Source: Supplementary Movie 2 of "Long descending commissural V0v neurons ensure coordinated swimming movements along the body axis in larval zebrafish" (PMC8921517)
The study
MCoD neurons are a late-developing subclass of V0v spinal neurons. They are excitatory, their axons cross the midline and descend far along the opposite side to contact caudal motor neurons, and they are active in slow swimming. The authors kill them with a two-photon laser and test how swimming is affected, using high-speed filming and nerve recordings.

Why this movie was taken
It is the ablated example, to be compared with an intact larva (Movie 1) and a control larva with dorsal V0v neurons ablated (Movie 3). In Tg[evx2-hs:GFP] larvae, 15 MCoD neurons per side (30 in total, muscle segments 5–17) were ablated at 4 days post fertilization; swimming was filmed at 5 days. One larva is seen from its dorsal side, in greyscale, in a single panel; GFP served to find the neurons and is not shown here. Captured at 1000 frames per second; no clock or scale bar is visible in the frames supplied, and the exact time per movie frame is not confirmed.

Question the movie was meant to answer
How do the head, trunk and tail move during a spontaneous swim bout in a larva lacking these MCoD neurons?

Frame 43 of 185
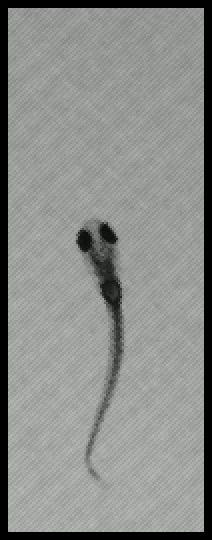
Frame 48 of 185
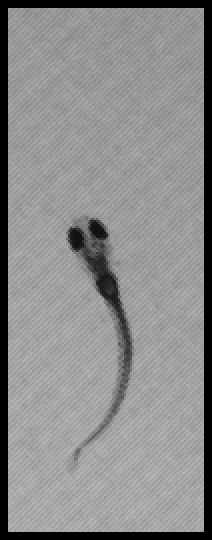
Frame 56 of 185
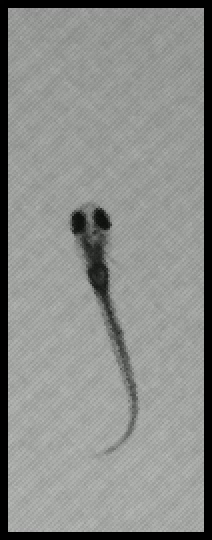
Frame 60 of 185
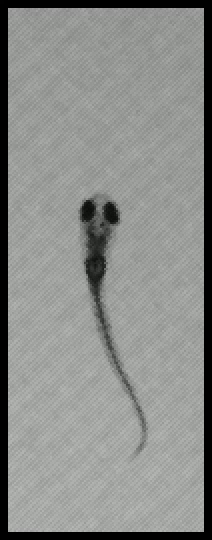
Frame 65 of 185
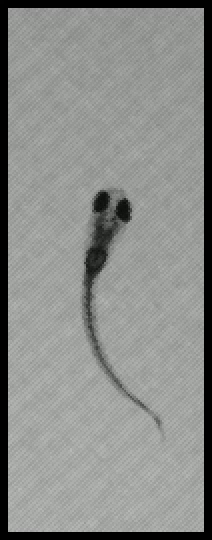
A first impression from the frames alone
The excess movement is rostral, although the ablated neurons target caudal motor neurons. Seen: between frames 50 and 72 the head swings from clearly one side to clearly the other, about 44 degrees by the earlier notes. The trunk behind the swim bladder forms a broad C (frames 48-50, 65-72, 90). The caudal tail still hooks nearly at right angles (frames 55, 75, 95). The notes give 15-16 degrees of yaw and a smaller rostral bend range in the two comparison larvae, with similar caudal bending in all three. Known: MCoD axons descend to contralateral caudal motor neurons and act in slow swimming. Inference: without this caudal-biased drive the remaining circuit may produce slow-swim power by recruiting rostral segments more strongly. MCoD neurons would then confine bending to the tail and steady the head, rather than simply powering the tail. A plainly more vigorous bout is the main alternative.

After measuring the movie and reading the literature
Mistimed body wave may swing the head
In one filmed bout, a larva lacking MCoD neurons swings its head and bends its front trunk more than two comparison larvae while its tail bends about the same, and a simple model suggests that most of the swing comes from front and rear trunk bending closer together in time, the C-shape effect the paper already reports.

The tests that would settle cause could not be run: the same larva before ablation, further ablated bouts, and bouts matched for speed. Everything measured here comes from one ablated bout and two control bouts.

A larval zebrafish swimming slowly normally keeps its head steady. The front of the trunk bends one way while the rear bends the other, so their turning effects largely cancel. In this bout, of a larva whose MCoD neurons were killed, they cancel less.

The first reader's observation holds. The head swings through 45 degrees, against 14 in the intact and 16 in the dorsal-V0v-ablated larva; an eye-to-eye axis agrees (46, 15, 17). The front trunk bends about twice as far per half-beat (40 versus 19 and 19 degrees), while the caudal tail bends about equally (116, 123, 119). The excess is rostral.

The interpretation is only partly supported. The timing along the body also differs: caudal bending follows rostral bending by 0.34 cycle instead of 0.50-0.52, though single beats nearly touch and other measuring windows give a smaller gap. C-shaped frames are 43% against 8-10%. A simple swimming model given each larva's bending roughly reproduces its yaw. Giving a control the ablated timing alone raises yaw about threefold; the ablated amplitudes alone raise it about 1.5-fold. Timing won in 108 of 108 settings, but these settings reuse three bouts and assumed mass and drag. Local rostral curvature is up only 1.2-1.6 fold. A secondary amplitude effect may be real; whether muscle drive causes it is untested.

Vigour is a weaker rival but not excluded. This bout travels further (0.68 versus 0.46-0.50 eye-tail lengths) yet beats more slowly, with no extra caudal bending. Over 50 bouts per group the authors found slightly lower speed and threefold larger yaw.

The source paper already reports the larger yaw, the shift from S to C, disturbed nerve timing and the explanation by lost opposition (Figs 3, 5, 6), with a clean control ablation. What is left is a regional bend profile, a kinematic lag and a model-based split of timing from amplitude, all agreeing with its account.

The lag in this bout is shorter yet regular, whereas the authors stress variability. In Fig. 6C two of five ablated fish have a similarly short phase, but with reduced regularity, and the two most regular lie near normal phase (read by eye). A stable reset is therefore unlikely, though not excluded.

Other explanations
1. First reader's idea, stronger recruitment of rostral segments. For: rostral bend doubled, local curvature up 1.2-1.6 fold, and amplitude alone does raise modelled yaw by a median 1.5 fold. Against: that is well short of the threefold observed, and a movie cannot tell muscle recruitment from passive bending. Main cause about 12%; a real secondary contribution about 40%.
2. A more vigorous or different bout, or a difference between individual larvae. For: larger displacement (0.68 vs 0.46-0.50 lengths), one bout each. Against: slower beat and no extra caudal bend; in the paper, over 50 bouts per group from 5 fish each, ablated fish are slightly slower (19.67 vs 21.19 um/ms) yet max yaw is 21.0 vs 6.4 deg. About 10%.
3. Non-specific laser damage. Against: the dorsal-V0v-ablated larva (1 of 1) resembles intact, as does Supplementary Fig. 1. About 2%.
4. Tracking artefact. Against: eye axis agrees with midline yaw; bends visible by eye. Under 1% for yaw; the exact rostral curvature ratio and control lags are less secure because control rostral bends are small.

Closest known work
Nearest: PMC8921517 (source, opened). Same phenotype and same timing explanation; what is left is only the regional bend amplitude, the kinematic lag and the model split of timing from amplitude, in one bout.
PMC10169611 (review, opened, MCoD/V0v passages): repeats that V0v neurons keep the head stable by coordinating diagonal trunk muscles.
PMC6531463 (V1 ablation, opened, passages): low-frequency beat with very large body bend in the fast-swim period; different neurons and gait.
PMC4820825 (opened, passages): timing of head yaw relative to body movement matters, and head movement need not be mere recoil, which is a caution against my pure-recoil model; no MCoD.
PMC4183566 (opened, passages): fictive rostrocaudal delay; no MCoD ablation or yaw in the passages read.
PMC7029186 (opened, passages): head-fixed tail kinematics; no yaw.
PMC6744451 (search abstract only): V2a timing versus amplitude control.

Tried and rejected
Against my reading or weakening it:
- Amplitude alone raised modelled yaw by up to 1.75 fold.
- Local curvature ratio falls from about 1.6 to about 1.2 as the polynomial degree rises.
- Lag gap shrinks with other rostral windows (0.29 vs 0.42-0.44), and single-beat ranges nearly touch (0.39 vs 0.40).
- Control lags are less certain because their rostral bends are small (R 0.82 in dorsal-V0v), so the smaller spread in the ablated larva may partly be better signal.
- A thirds-based S/C split (0.20-0.45 x 0.45-0.70) left most frames as I (0.69 / 0.91 / 0.86), S frames were low in all (0.07 / 0.09 / 0.14) and so did not show S loss clearly; C was 0.24 / 0.00 / 0.00.
- The ablated bout travels further, opposite to the paper's mean.
Rejected: swim-bladder-seeded tracking, false curvature in the comparison movies. The intact and dorsal-V0v bouts look alike (caudal bend r = 0.97) but differ in background and were treated as different larvae. The last literature search was refused for quota.

